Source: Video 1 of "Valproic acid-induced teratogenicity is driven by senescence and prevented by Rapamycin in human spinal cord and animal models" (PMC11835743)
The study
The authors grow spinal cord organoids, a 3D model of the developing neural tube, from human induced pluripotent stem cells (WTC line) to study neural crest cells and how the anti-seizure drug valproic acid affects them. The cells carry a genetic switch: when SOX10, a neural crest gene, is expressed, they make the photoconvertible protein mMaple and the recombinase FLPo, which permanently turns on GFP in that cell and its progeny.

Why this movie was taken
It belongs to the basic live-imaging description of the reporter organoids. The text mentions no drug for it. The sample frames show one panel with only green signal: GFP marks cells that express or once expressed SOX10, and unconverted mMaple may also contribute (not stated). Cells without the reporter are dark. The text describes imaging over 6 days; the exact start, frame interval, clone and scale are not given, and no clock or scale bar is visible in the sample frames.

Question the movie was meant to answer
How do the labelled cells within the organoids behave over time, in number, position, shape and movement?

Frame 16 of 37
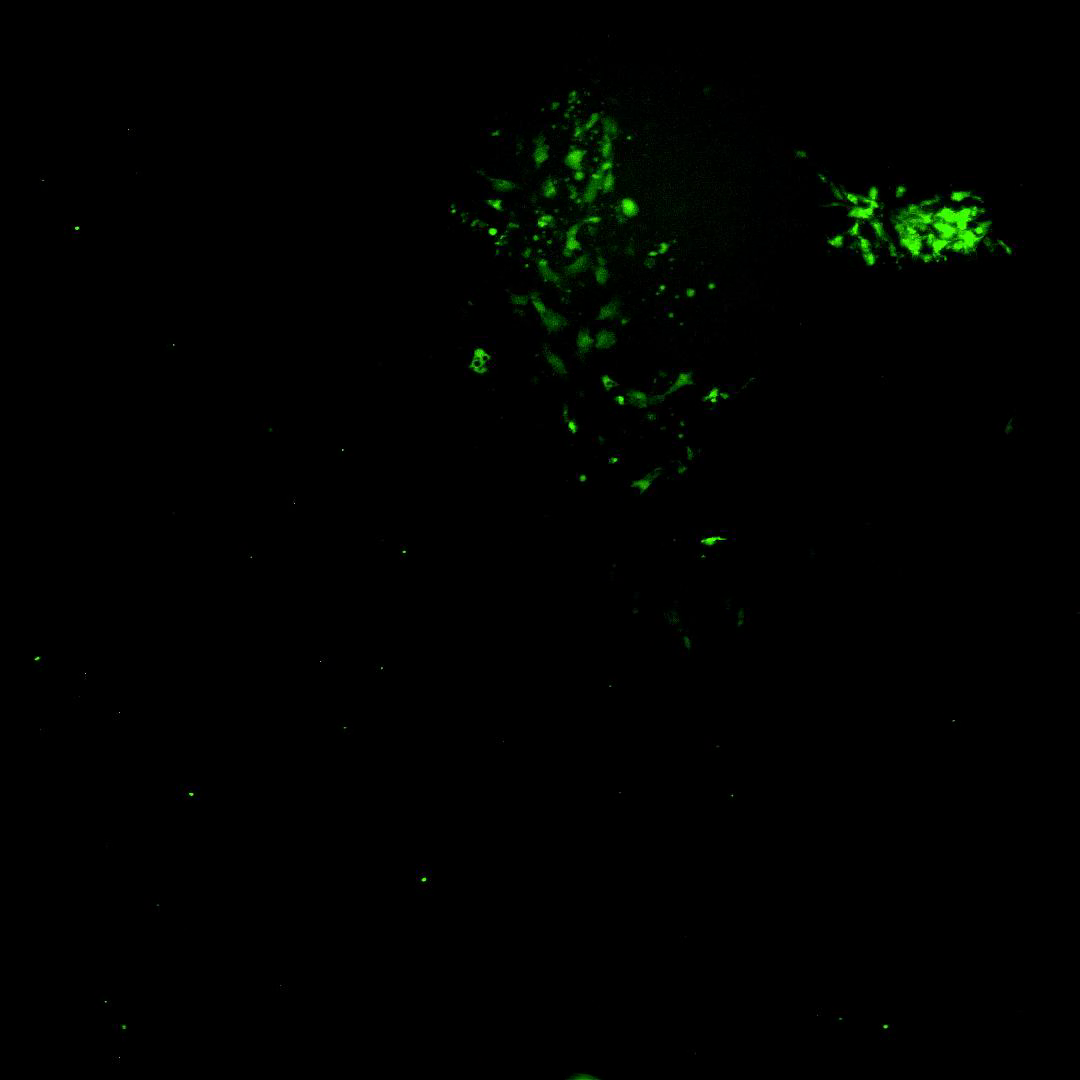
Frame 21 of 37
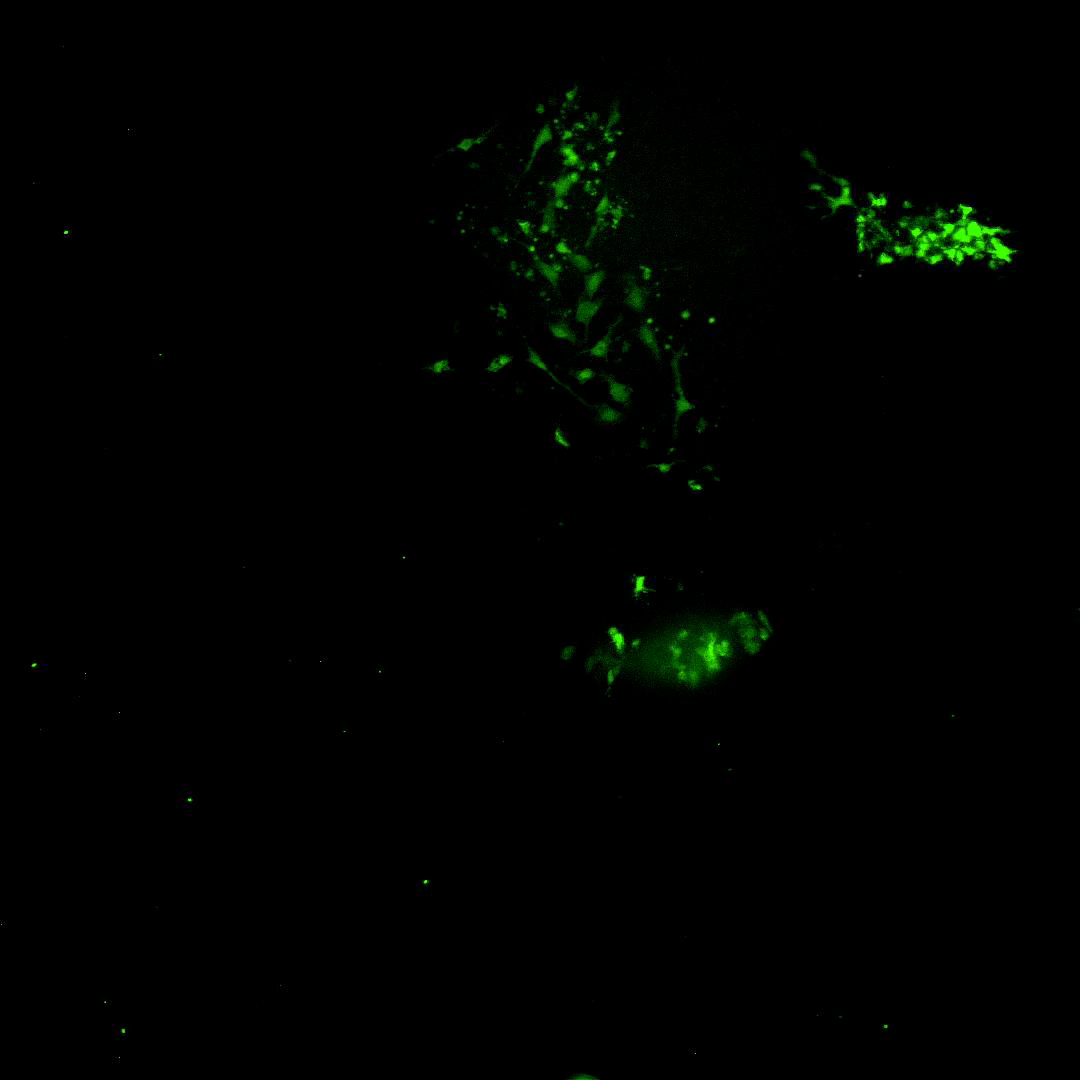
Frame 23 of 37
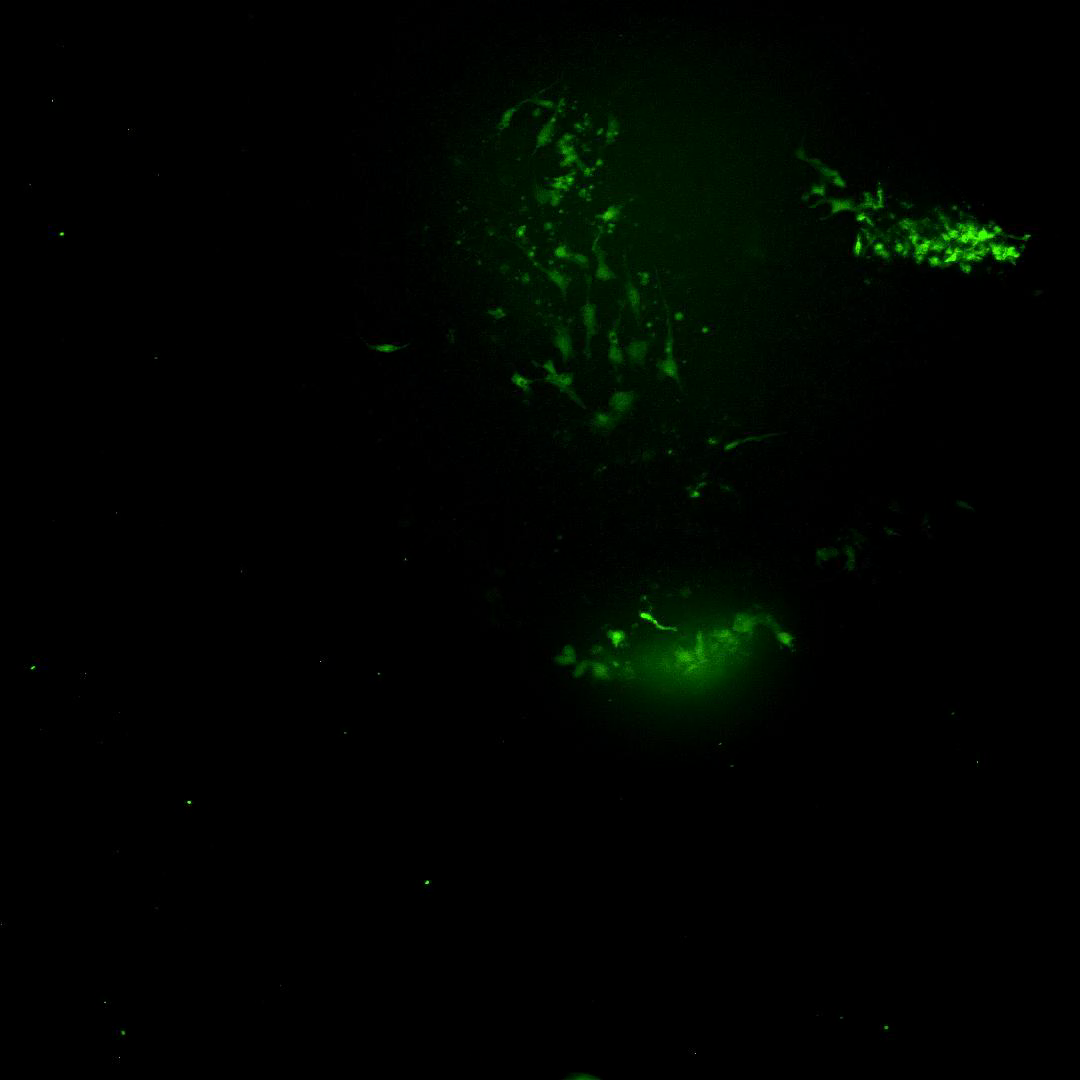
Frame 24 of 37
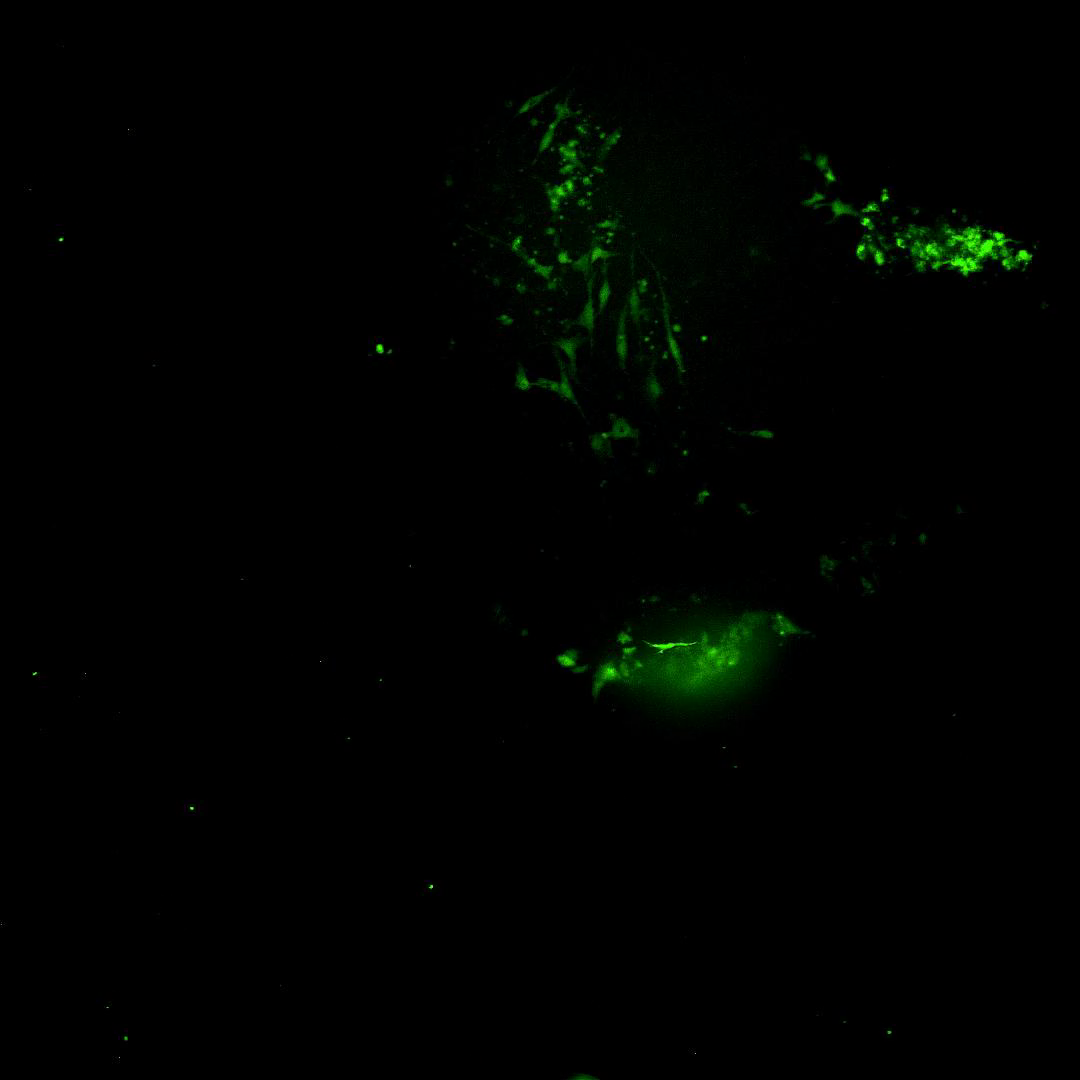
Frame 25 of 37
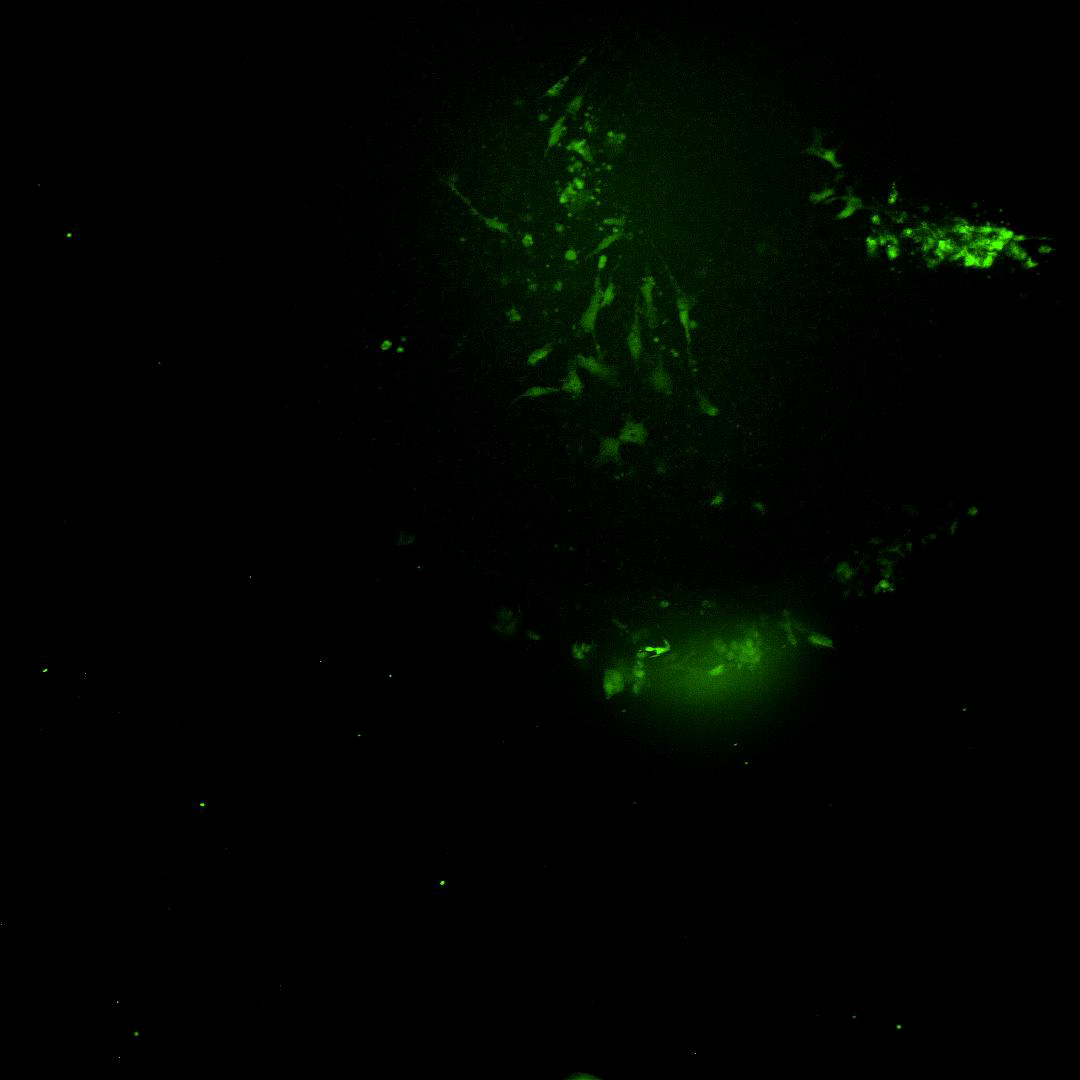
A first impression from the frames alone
Late crest-lineage groups appear in sequence along one arc and flatten into bands along it. Frames: the third territory appears (14-21), then the fourth group next to it (22-25). The fourth group then lengthens toward the compact patch, and faint cells start to fill the remaining gap near the field edge (about 32-37). Over the same period the compact patch and third territory thin into bands lying roughly along this curve. Inference: the arc may be the rim of an organoid, or an unlabelled tissue boundary, where crest-lineage cells arise or settle, with the loose patch spreading on another surface or depth. A travelling order of appearance could be a spreading wave of SOX10 activation, migration along a boundary, or a curved surface tilting through the focal plane. Known biology: crest arises along the border of neural tissue, so a line of origin would be meaningful.

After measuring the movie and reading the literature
Labelled edge cells come into view both ways
In one human spinal cord organoid, two groups of neural-crest-lineage cells come into sharp view one after the other along a curved band, spreading both ways from a spot that was already glowing out of focus, so tissue movement into focus may explain part of what looks like a wave, though this could not be tested with depth.

The tests that would settle this, z-stacks, brightfield and border-marker staining, cannot be run on these files, and the one focus test available, the width of the early glow, was inconclusive. The cause is therefore untested.

The question is whether neural-crest-lineage cells arise in order along a border of the organoid. In this one organoid, the order of first sharp appearance is real for two late groups. The third territory begins at frame 14; the fourth begins at 22-23 and reaches the field edge by 34. It spreads both ways from one point: distance from that point ranks the times (rho 0.92), a one-way order does poorly (0.50). There is a jump between the groups, so a smooth front is not shown. The compact patch was labelled from the start, no single circle fits all groups, and flattening is transient.

The third territory was not empty beforehand. Blurred glow rises there through frames 7-12 and moves outward by about 48 px. From frame 13 the background is clipped to black, hiding faint signal and making arrival look abrupt. Cells then sharpen in the centre first and on both flanks later. The single non-debris component at frame 14 was already red, so some mMaple had been made by then. A labelled lobe moving or growing into the imaged layer explains this best, about 50%. The fourth group gives no such support: no prior glow in frames 1-12, and it cannot be checked in 13-21.

New labelling probably contributes. Cells at 18-24 are nearly without red, yet the third territory equals the loose patch at frame 25, while the compact patch stays at zero. Local movement or division may also matter: nearly all components lie within 40 px of one in the frame before, though 4 of 7 at the fourth group's start do not.

The paper reports the third territory as de novo specification (SFig3c) and outlines both groups as tracks (SFig3e), coloured mMaple-negative. In Video 2, the red channel of the same organoid, both are briefly red and fade within two or three frames, unlike the loose patch; I cannot explain that. Video 2 also has two frames out of place.

The nearest work opened, PMC5705211, shows crest cells leaving the edge of attached human spheres. What is left as new is a two-sided order in one organoid, not a demonstrated wave.

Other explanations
1. Local new SOX10 activation, the authors' reading: about 25% as main cause for the third territory, higher as a contribution. For: low red at 18-24 then strong red at 25, compact patch 0.00 in the same frame, arguing against bleed-through. Against: already red at frame 14 (1 of 1 component); depth uncontrolled; the red fades within 2-3 frames while the loose patch keeps it, unexplained.
2. Spreading SOX10 wave along a border: about 10%. For: ordered first frames on each side; fourth group without prior glow in frames 1-12. Against: two groups only, a gap of about 7 frames between bins at 740 and 780, and the compact patch is labelled from the start.
3. Local movement or division along the edge: about 15-20%. For: 139 of 148 third-territory and 122 of 130 fourth-group components lie within 40 px of a component in the frame before. Against: that is proximity, not tracking; at the fourth group's start 4 of 7 have no such neighbour; incoming red cells from the loose patch differ from mostly non-red new cells.
4. Stage refocus alone: below 5%. Debris stays sharp and appearance goes on through frames 16-23 with shifts under 1 px, though shifts and clipping at 13-15 coincide with the first sharp cells.

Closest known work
Nearest apart from the source: PMC5705211 (opened, passages): human iPSC neural crest spheres attach, and outermost cells spread and scatter in time-lapse. Same: edge outgrowth from a sphere. Different: no SOX10 lineage switch and no sequence along an organoid edge. PMC11835743 (source, opened): same organoid, new mMaple+ cells and track map. PMC9023813 (opened, passages): crest cells surround epithelial spinal progenitor colonies. PMC8140076 (opened, passages): crest in elongating gastruloids, stained at stages. PMC9033270 and PMC5249153: not opened, leads only. Left as new: only the two-sided order of first sharp appearance in one organoid, cause undetermined.

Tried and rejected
One circle through all groups: poor fit. One-way order: 0.50 against 0.92 for distance from seed. Lasting flattening: transient. Glow width as a focus test: inconclusive. Prior glow at the fourth group: none in frames 1-12. Early organoid outline by high-pass: dominated by illumination contours. Bleed-through as source of red: argued against by the compact patch. Misordered frames in the main movie: rejected. Rapid red loss in 25-27 while the green pattern stays correlated 0.975-0.981: unresolved. My first draft called the whole sequence a focus artefact; withdrawn as wider than the evidence.

